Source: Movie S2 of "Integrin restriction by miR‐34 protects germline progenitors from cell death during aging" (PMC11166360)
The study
The authors examine spontaneous germ cell death (GCD) at the apical tip of the adult Drosophila testis, where somatic cyst cells engulf and degrade live spermatogonia (germline progenitors), and ask how it is regulated during aging, including the part played by the microRNA miR-34 and integrin receptors.

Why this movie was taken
To follow an integrin pathway component during GCD. Live testis, cultured ex vivo, from young flies carrying an ILK-GFP protein trap, which reports the endogenous level and location of Integrin-Linked Kinase, used as an indicator of integrin activity. Four panels, left to right: ILK-GFP, LysoTracker (acidic compartments), Hoechst (DNA), each in grayscale, then the merge (green, red, blue). Arrow: a GCD event; the arrowhead is probably a second one (not confirmed in the text available). Yellow asterisk: the hub, by the convention of the paper's figures. Printed clock (h:min:s) 0:00:00 to 5:58:47; 59 frames, about 6 min apart if evenly spaced. Scale bar 10 µm.

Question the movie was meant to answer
Where is ILK-GFP, and how do ILK-GFP, LysoTracker and Hoechst signals behave over time at the marked sites?

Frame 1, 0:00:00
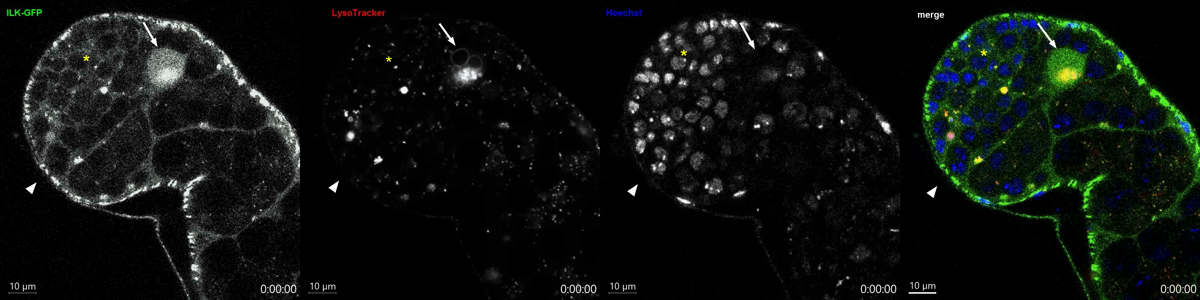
At the apical tip of the testis, hub cells maintain germline and cyst stem cells. Each differentiating spermatogonial clone is enclosed by two somatic cyst cells, which support it but can also engulf and acidify it during germ cell death (GCD). ILK links integrins to actin, so its level and location serve here as an indicator of integrin adhesion. The movie asks whether ILK gathers where cyst cells consume germ cells.

ILK-GFP is strongest in the muscular sheath, where regularly spaced bright patches are probably integrin attachment sites, and it traces thinner somatic borders around the germline cysts. Small, densely packed, Hoechst-bright nuclei lie near the hub, with larger, dimmer germline nuclei farther away.

The death at the arrow is already advanced. A rounded body, much larger than nearby nuclei, is filled with ILK-GFP. LysoTracker marks an intensely acidic mass on one side and faint rings on the other, probably acidic vesicle rims. Hoechst shows only a diffuse smudge there, consistent with DNA breakdown, though an out-of-plane nucleus is possible. Because GFP usually dims in acid, the signal overlapping the acidic mass could include autofluorescence or bleed-through; the ILK-GFP outside it is less ambiguous. At the arrowhead, no comparable body is evident yet.

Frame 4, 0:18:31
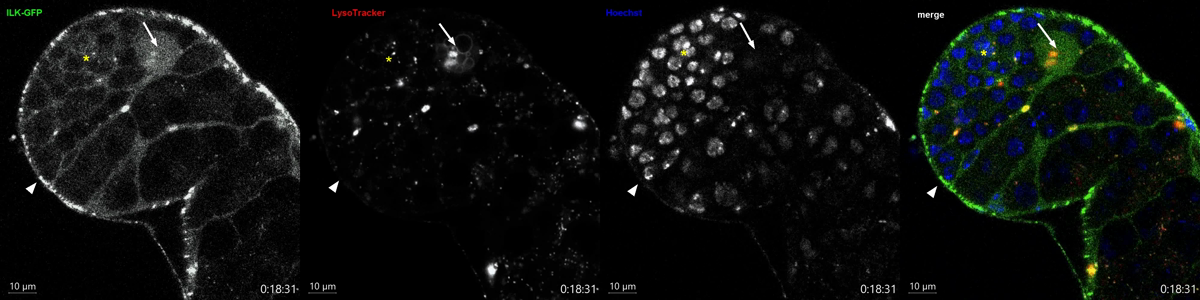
The dying germ cell material at the arrow seems to be divided among several separate compartments. The bright acidic mass gives way to a cluster of LysoTracker rings by 6 to 12 min. By 18 min, compact acidic patches lie beside rings that still have dark centres. In other live testes, blebs with a LysoTracker-positive, cyst cell membrane-positive surface and an unlabelled interior pinch off dying germ cells (PMC9205596), so the rings are probably such blebs rather than cargo waiting to be acidified. Nuclei elsewhere also change between frames, so a shifting focal plane could explain the mass fading and the patches appearing; this is not proof of re-acidification.

ILK-GFP dims there but stays diffuse, and the body now tapers into the somatic border between cysts. This suggests that much of the ILK-GFP is in swollen cyst cell cytoplasm around the cargo, rather than in the germ cell. The new acidic patches show little matching ILK-GFP enrichment, so ILK is not clearly concentrating in them. The faint Hoechst smudge is gone, leaving no nucleus in this plane. At the arrowhead, no death is evident yet.

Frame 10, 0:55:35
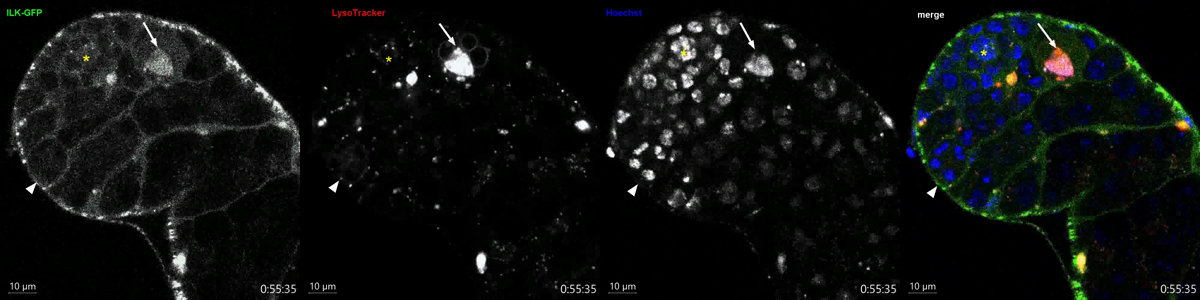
The dying germ cell material at the arrow is now one large, strongly acidic compartment that still contains DNA-binding signal. LysoTracker fills a compact mass by 24 min, and the mass looks larger by 43 min and persists. The neighbouring rings keep unlabelled interiors throughout, which fits blebs leaving the cargo better than compartments about to acidify.

Hoechst is weak there until 37 min, then fills the mass at 43 min. This could be condensed germ cell DNA, but the abrupt onset and changing nuclei elsewhere suggest that focal drift contributes. My earlier inference of DNA breakdown is therefore weakened: DNA may have lain out of plane.

ILK-GFP now also marks the mass above a diffuse surrounding pool. Other acidic bodies, including one that appears nearer the hub at 31 min, shine in this channel too, so bleed-through or autofluorescence could explain it; ILK recruitment is not established.

At the arrowhead, a clone shows the first hints of change: several compact, bright Hoechst clumps come into view from 37 to 49 min, and LysoTracker shows a very faint rounded outline at 49 to 55 min, possibly early acidification. Dividing spermatogonia could also have such compact chromatin.

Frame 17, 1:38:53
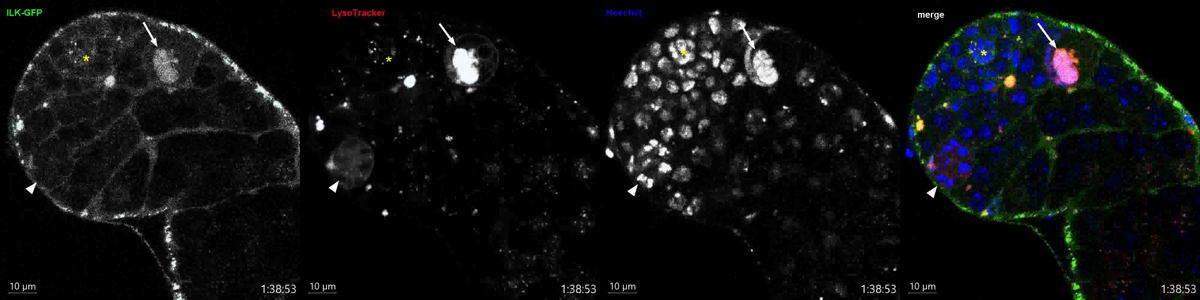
A second germ cell death is now acidifying at the arrowhead, which supports the earlier hint. The faint LysoTracker outline fills into a rounded, cyst-sized body by about 1:08 and brightens gradually to 1:39, still far dimmer than the arrow's mass. Several compact, Hoechst-bright clumps lie within it, so an interconnected spermatogonial clone is probably dying together with its chromatin condensed. They were already bright before the acid signal became clear; mitotic chromosomes could look similar, but the progressive acidification favours death. ILK-GFP shows only a thin outline there, with no evident enrichment in this plane, so early acidification does not visibly require a large local ILK increase.

At the arrow, the acidic core persists and its Hoechst signal becomes brighter and lobed, perhaps from several compacted nuclei. A dimmer Hoechst crescent appears around it from about 1:08 to 1:14, within a weakly LysoTracker-positive surround. Leaked DNA, or dye accumulating in acid, could explain this. From about 1:14 a single faint LysoTracker rim, about 20 µm across, encloses core, crescent and remaining rings, so they probably share one swollen body. ILK-GFP still overlaps the core, with the same bleed-through caveat, while the diffuse pool around it has dropped to less than half its starting level. The sheath dims by only about a fifth, so bleaching alone is an unlikely cause.

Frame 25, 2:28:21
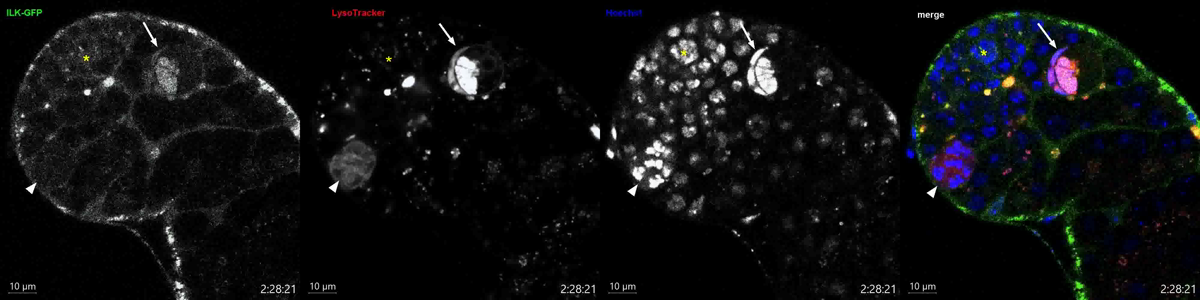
At the arrow, the phagocytic compartment is separating its contents into distinct domains. The earlier dim Hoechst crescent brightens and sharpens into a cap along the hub-facing side of the core, with a dark gap between them by 2:22. Core and cap still lie inside the same faint LysoTracker rim. The cap's LysoTracker signal stays well below the core's although its Hoechst signal is strong, so Hoechst does not simply follow acidity. The cap may be DNA-rich cargo in a less acidic space; a flattened cyst cell nucleus is possible but less likely, as it appears to lie inside the rim. The core's dark seams suggest packed germ cell remnants. ILK-GFP channel signal is strongest in the core, which keeps bleed-through or autofluorescence plausible. A weaker ILK-GFP haze, about half the core's level, lies over and beside the cap, with a fine line along its edge at 2:28; this could be the cyst cell cytoplasm and membrane on the hub-facing side.

At the arrowhead, the dying clone continues to acidify. LysoTracker rises by about half between the Hoechst clumps, which become brighter and more distinct, about ten in this plane. Their persistence for over an hour further favours condensed, dying nuclei over mitosis. A compact acidic body settles against the clone's hub-facing tip from about 2:10, perhaps a lysosome. ILK-GFP still shows no enrichment in the clone.

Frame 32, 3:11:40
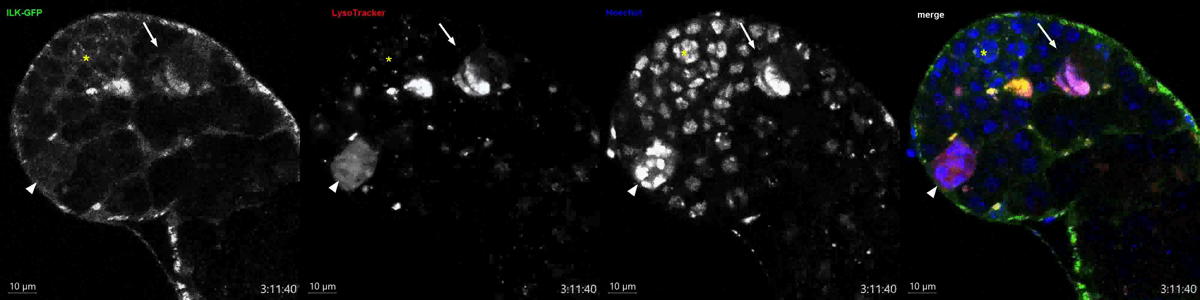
At the arrow, the phagocytic compartment appears to be breaking down its acidic core unevenly. From 2:40 the solid LysoTracker mass becomes a hooked remnant, brightest at the end farthest from the hub, while its hub-side part dims. Hoechst still marks core and cap, but both look smaller by 3:11, consistent with digestion, although focal drift could contribute. The ILK-GFP channel signal retreats with the core but keeps its brightness in the part that stays strongly acidic. It is therefore bound to the acidic remains rather than building up around them, and the diffuse pool outside stays low.

At the arrowhead, acid is spreading through the dying clone: LysoTracker becomes more uniform and brightens by roughly half. Hoechst clumps persist, but signal now also fills the space between them, perhaps because DNA is leaking or dye is collecting in acid. A faint ILK-GFP haze begins to fill the clone from about 2:40 and is clearly above the neighbouring cyst interior by 3:11.

Between hub and arrow, a small acidic body becomes a much larger one at 2:59, where a LysoTracker haze had been. Fusion or drift into focus could explain this. Its ILK-GFP channel signal rises in step without a clear Hoechst counterpart, keeping autofluorescence or bleed-through plausible.

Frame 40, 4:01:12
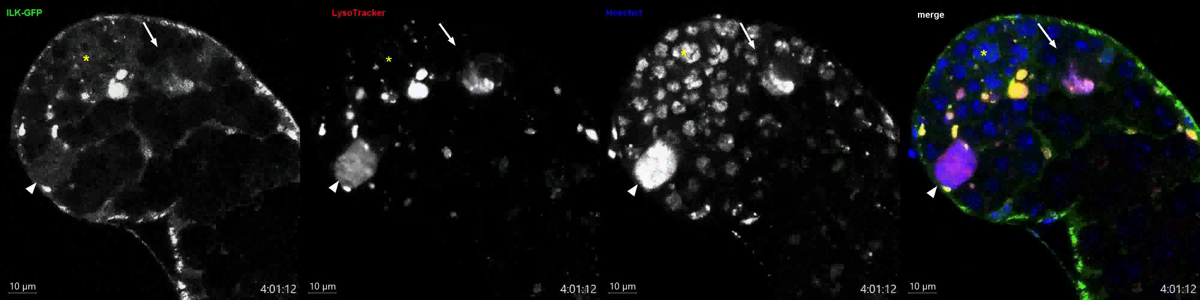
At the arrowhead, the dying spermatogonial clone is losing its separate nuclei. Hoechst clumps are still distinct at 3:30, but signal fills the space between them from about 3:36, and by 4:01 the body is almost uniformly bright. Neighbouring nuclei brighten far less, so the change is mainly local. Nuclear boundaries are probably failing and DNA spreading through the shared remains; in other live testes, packed single nuclei likewise mix into one DNA bundle after acidification (PMC9205596). Display saturation could hide surviving clumps, and because LysoTracker also rises, by about a third, dye held in acid could add to the diffuse signal. The ILK-GFP haze across the clone strengthens by about 40%, while neighbouring cyst interiors stay flat. It may be cyst cell material entering the clone, or autofluorescence or bleed-through from the acidic, dye-rich remains. The bright spots bordering the clone are also strongly acidic, with the same caveat.

At the arrow, digestion seems to continue slowly: the acidic remnant shrinks and dims, and the Hoechst core and cap shrink and become harder to separate. The ILK-GFP channel signal shrinks with the remnant and still follows its most acidic parts. A small Hoechst-positive body beside the cap from 3:30 to 3:55 may be a cargo fragment. Between hub and arrow, the acidic body condenses into a compact sphere, with a second beside it by 4:01, probably maturing lysosomal remnants.

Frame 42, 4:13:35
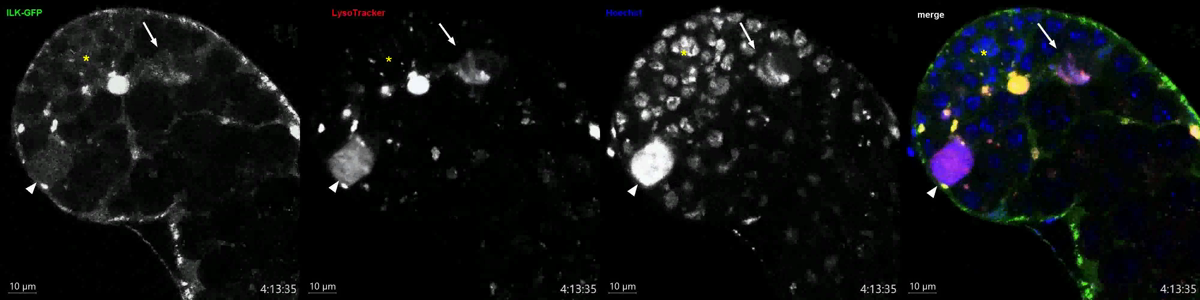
At the arrow, the cyst cell is still dismantling its cargo: the compact LysoTracker and Hoechst remnant loosens into dimmer, streaked material by 4:13, and core and cap can no longer be told apart. The two signals fade together, as expected if DNA is degraded inside the acidic compartment, though some loss may be focal drift. The ILK-GFP channel signal dims with the remnant and still follows its acidic streaks closely, above a diffuse patch that extends beyond them, probably surrounding cyst cell cytoplasm. The close match to acid keeps autofluorescence or bleed-through plausible, and no new enrichment is seen.

Between hub and arrow, the smaller acidic body disappears by 4:07, leaving small fragments on the large sphere. It may have fused with it, but the sphere barely grows, so drift out of plane is also possible. An ILK-GFP somatic border runs up to this sphere, fitting a location within a cyst cell.

The arrowhead clone changes little. Its Hoechst stays uniformly bright and LysoTracker moderate, so the loss of distinct nuclei looks lasting rather than a flicker, and the diffuse ILK-GFP channel signal persists across it.

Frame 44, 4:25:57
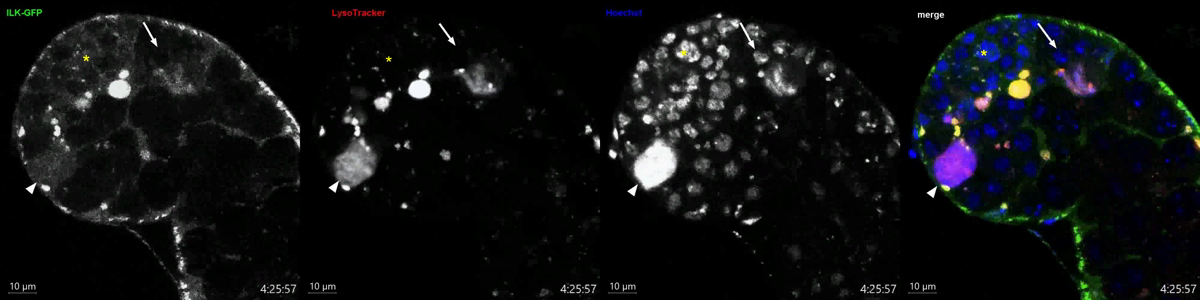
At the arrow, the cyst cell's degradation compartment still holds DNA-containing remains, now with fresh acidic activity at its edge. A small Hoechst-positive fragment at the hub-facing end gains LysoTracker signal at 4:19, and by 4:25 a distinct acidic spot sits beside it. Lysosomes may be docking with this piece, though drift into focus is possible. The streaked remnant changes little. ILK-GFP channel signal forms a diffuse patch and remains brighter on the acidic streaks and on the new spot, so it still tracks acid there.

The smaller acidic body beside the large sphere returns over 4:19 to 4:25, so its earlier disappearance was more likely movement out of plane than fusion. Another acidic body, between that sphere and the arrowhead clone, enlarges in LysoTracker, Hoechst and the ILK-GFP channel together, so it probably holds cargo DNA. Its ILK-GFP signal relative to LysoTracker is about twice that of the arrowhead clone. This uneven ratio makes simple LysoTracker bleed-through less convincing as the sole source, leaving autofluorescence or varying GFP content plausible, although saturation limits comparison.

The arrowhead clone keeps its Hoechst-rich, moderately acidic contents, with ILK-GFP channel signal creeping up slightly; Hoechst is too saturated to show whether DNA is being cleared.

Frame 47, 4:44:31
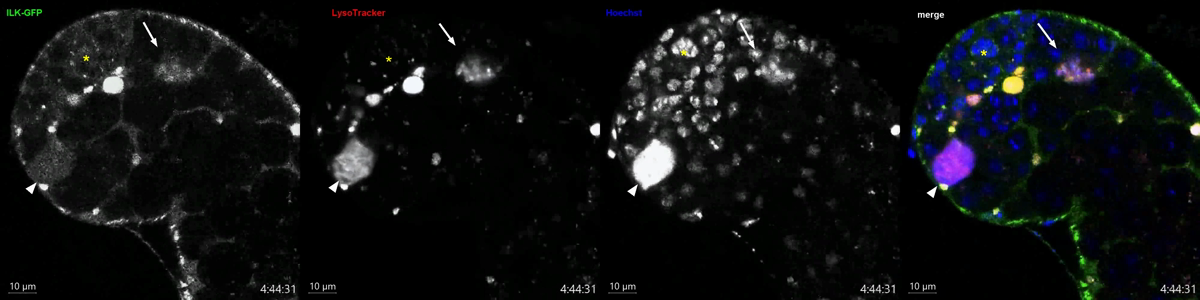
At the arrow, the cyst cell still holds acidic, DNA-containing remains, but they are breaking into smaller domains. The streaked remnant becomes a curved, Hoechst-bright body studded with compact LysoTracker spots at 4:32, and by 4:44 it is shorter, ragged and dimmer in Hoechst. The acidic spot at its hub-facing end is no longer distinct by then, so lysosome docking and fusion are possible. However, neighbouring nuclei and somatic borders also change by 4:44, so much of the shortening may reflect a shifted plane. The ILK-GFP channel brightens with the acidic spots at 4:32 and dims with them by 4:44, over a diffuse patch. It still follows acid closely, so true ILK cannot be told from autofluorescence or bleed-through there.

The large acidic sphere and its smaller neighbour persist as separate bodies, further weakening the earlier fusion idea. At the sheath, a body newly prominent at 4:44 is bright in all three channels, which fits broad autofluorescence better than specific ILK recruitment.

The arrowhead clone remains uniformly Hoechst-rich, with slightly mottled LysoTracker. Its diffuse ILK-GFP channel signal is now well above that of neighbouring cyst interiors. Its Hoechst-positive area is unchanged, so there is no sign yet of DNA clearance.

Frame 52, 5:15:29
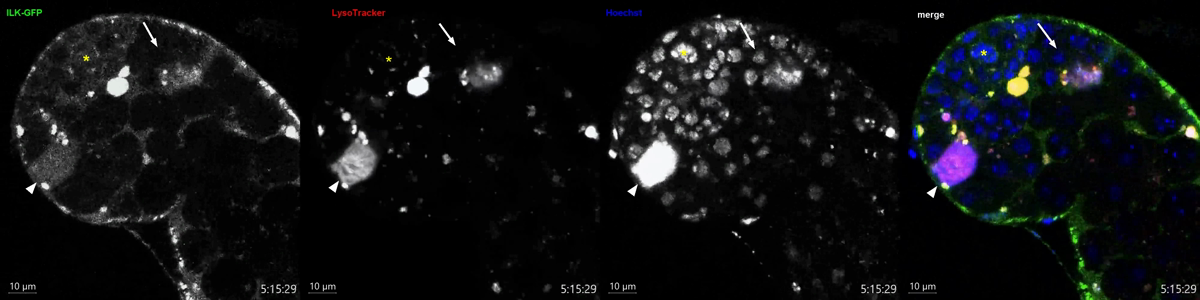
Cyst cells appear to be bringing more small acidic vesicles to both sets of remains, although movement into the focal plane could look the same. At the arrowhead, compact LysoTracker-positive bodies press onto the clone's hub-facing end by 5:03 and stay there through 5:15, joining the acidic bodies long present near that tip. They may be lysosomes docking with the phagocytic compartment, but no fusion is visible. The clone stays Hoechst-rich and moderately acidic, so any delivery has not yet visibly cleared its DNA. A nearby small body carrying both LysoTracker and Hoechst signal, distinct from 4:56, could be a separate cargo fragment.

The clone's diffuse ILK-GFP channel signal rises by about 40% over this half hour, while LysoTracker climbs only slightly and neighbouring cyst interiors barely change. LysoTracker bleed-through is therefore a poor sole explanation. Cyst cell ILK could be accumulating in or around the clone, but autofluorescence of the digesting remains, or spill from its saturated Hoechst, could also do this.

At the arrow, acidic bodies lie between the large sphere and the remnant at 5:03, and several border the remnant's hub-facing edge by 5:15. This fits vesicle traffic, but frames 6 min apart cannot track individual bodies. The remnant still holds DNA and acid, and the ILK-GFP channel remains brightest on its acidic parts and on the vesicles, with the earlier autofluorescence caveat.

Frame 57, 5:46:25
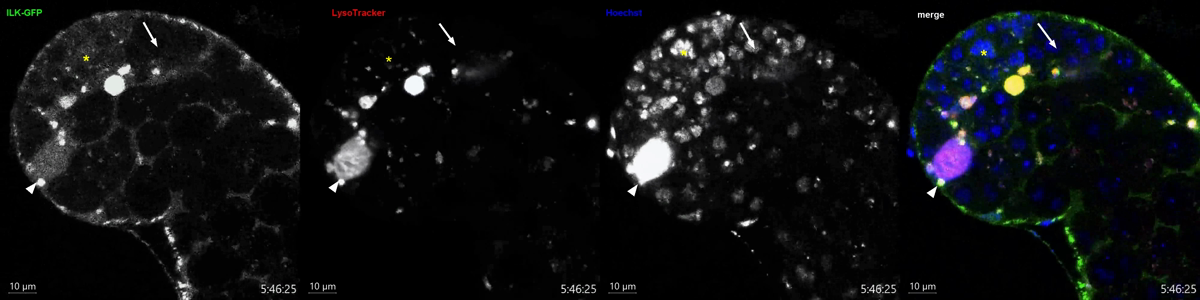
At the arrow, the cyst cell appears to be nearing the end of digestion in this plane. Hoechst and LysoTracker fade together over about 30 min, from a bright streaked remnant to grainy, diffuse material by 5:27 and a faint smear by 5:46. This fits DNA loss within the acidic compartment, but neighbouring nuclei change too, so sinking out of focus probably contributes. The ILK-GFP patch also shrinks back toward a thin somatic border, with no late enrichment. A compact acidic body stays at the remnant's hub-facing edge, perhaps a lysosome or residual body.

Between hub and arrowhead, a larger acidic body emerges at 5:40 beside elongated Hoechst material and persists at 5:46. It lies near the small dual-labelled body noted earlier, so it may be the same cargo returning to focus rather than a new death. It also shines in the ILK-GFP channel, where autofluorescence remains possible.

The arrowhead clone puts out a rounded lobe on its sheath-facing side, prominent by 5:27 and still attached at 5:46. The lobe carries both Hoechst and LysoTracker signal, so it is probably a piece of cargo bulging or being pinched from the clone, though drift could bring it into view. The clone remains Hoechst-rich with no shrinkage of its DNA-positive area, and LysoTracker has levelled off. Its ILK-GFP channel signal still climbs, which weakens LysoTracker bleed-through as the cause.

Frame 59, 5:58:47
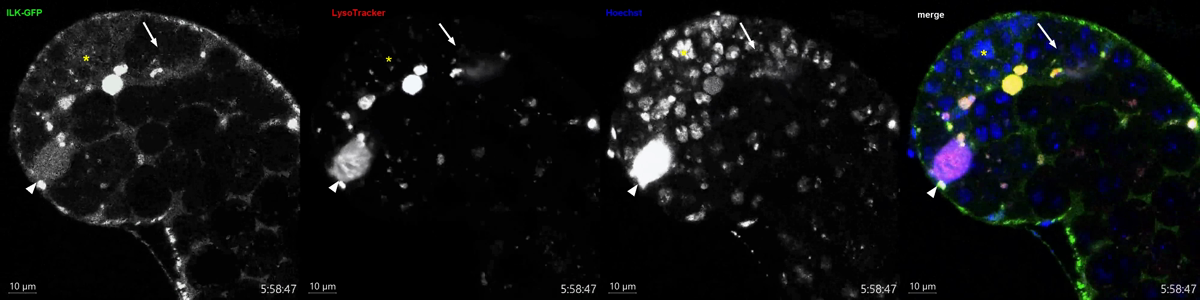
At the arrow, the cyst cell has not finished clearing its cargo: the faint LysoTracker smear persists and looks slightly stronger by 5:58, with a weak Hoechst trace. The earlier near-complete fading therefore overstated digestion and was probably partly focal drift. The acidic body at the remnant's hub-facing edge goes from compact to elongated and two-lobed by 5:58, which could be a second vesicle arriving or coming into focus. An ILK-GFP band still runs from the large acidic sphere along the remnant, so the somatic cytoplasm remains there without clear new recruitment.

The arrowhead clone stays Hoechst-rich, with mottled LysoTracker; its sheath-facing lobe flattens back or leaves the plane. Two small acidic bodies remain against its hub-facing end without visible fusion, so close contact has not visibly sped DNA clearance. The clone's ILK-GFP channel signal reaches its highest level, about four times that at 2:28, and now clearly stands out from neighbouring cysts.

Over six hours, the clone acidified first, then lost distinct nuclei, and gained ILK-GFP channel signal late. The rise continued for nearly an hour after LysoTracker levelled off, so it is not simply LysoTracker bleed-through. It could report cyst cell ILK gathering in or around the dying clone, but autofluorescence and spill from saturated Hoechst remain possible, so this movie alone does not establish ILK recruitment to GCD.

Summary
Somatic cyst cells enclose differentiating spermatogonial clones and can engulf and acidify them during germ cell death (GCD). The movie catches two deaths at different stages. At the arrow, death was already advanced at 0:00: a rounded body filled with diffuse ILK-GFP held an acidic mass and LysoTracker-rimmed rings, probably the blebs known to pinch off dying germ cells (PMC9205596). By 1:39 a single faint rim enclosed a strongly acidic, Hoechst-positive core and a less acidic Hoechst crescent, which sharpened into a cap by 2:22. From 2:40 the core became uneven, and its acid and DNA signals declined toward a faint smear by 5:46. Some of this loss was probably focal drift, since remnants persisted at 5:58.

At the arrowhead, a whole clone acidified from about 1:08, with Hoechst-bright clumps inside. Between 3:36 and 4:01 the clumps merged into uniform signal, probably through nuclear breakdown. The clone stayed acidic and its Hoechst-positive area did not shrink by the end, though saturation hides any change in amount. Small acidic bodies collected beside both sites, perhaps lysosomes or cargo remnants.

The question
The movie answers this partly. ILK-GFP marks the sheath and the somatic borders between cysts. At the arrow it fills the body at 0:00. The diffuse pool then falls to less than half by 1:39, more than the sheath dims, while a second component follows the acidic remains until about 5:21. LysoTracker and Hoechst there first intensify (1:39), then fall. At the arrowhead, LysoTracker rises from 1:08 and levels off near 5:00, and Hoechst becomes uniform by 4:01. ILK-GFP is only a thin outline at 1:39, then the channel brightens through the clone from about 2:40, to about four times its 2:28 level by 5:58, while neighbouring cysts change little. The last part of this rise outlasts the LysoTracker rise, so LysoTracker bleed-through is not enough to explain it. ILK may therefore gather at GCD after acidification, but autofluorescence and spill from saturated Hoechst are not excluded, and integrin activity is not measured directly.

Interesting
1. The arrowhead clone acidified while its Hoechst clumps were still distinct, and lost them over two hours later. The same order, from packed nuclei to one DNA bundle after acidification, is known from other live testes, where DNA degradation takes an estimated 2 to 4 hours (PMC9205596). Acidification may drive nuclear breakdown. I am fairly confident of the order, but not of the cause. Blocking the V-ATPase or lysosomal DNase II, with a nuclear envelope marker in the germline, would test it.

2. The arrow's core and cap both held Hoechst signal inside one rim but differed strongly in acidity, and a weak ILK-GFP haze lay along the cap. One phagocytic structure may contain compartments at different stages, or the cap may be a flattened nucleus. Confidence is moderate for the difference, low for its meaning. Z-stacks with germline histone, cyst cell membrane and Lamp1 markers would distinguish these.

3. ILK-GFP channel signal was strong at the arrow's advanced death, low while the arrowhead clone first acidified, and high there later. Cyst cells may use ILK mainly in the later, degrading stage: cyst cell membranes concentrate at sites of DNA degradation (PMC9205596), and this study's Movie S1 shows βPS integrin in notches of degrading clones. Confidence is moderate for the late rise, low for its being ILK. Imaging many deaths from onset, with GFP-negative controls, an acid-stable tag and cyst cell-specific ILK knockdown, would test this.

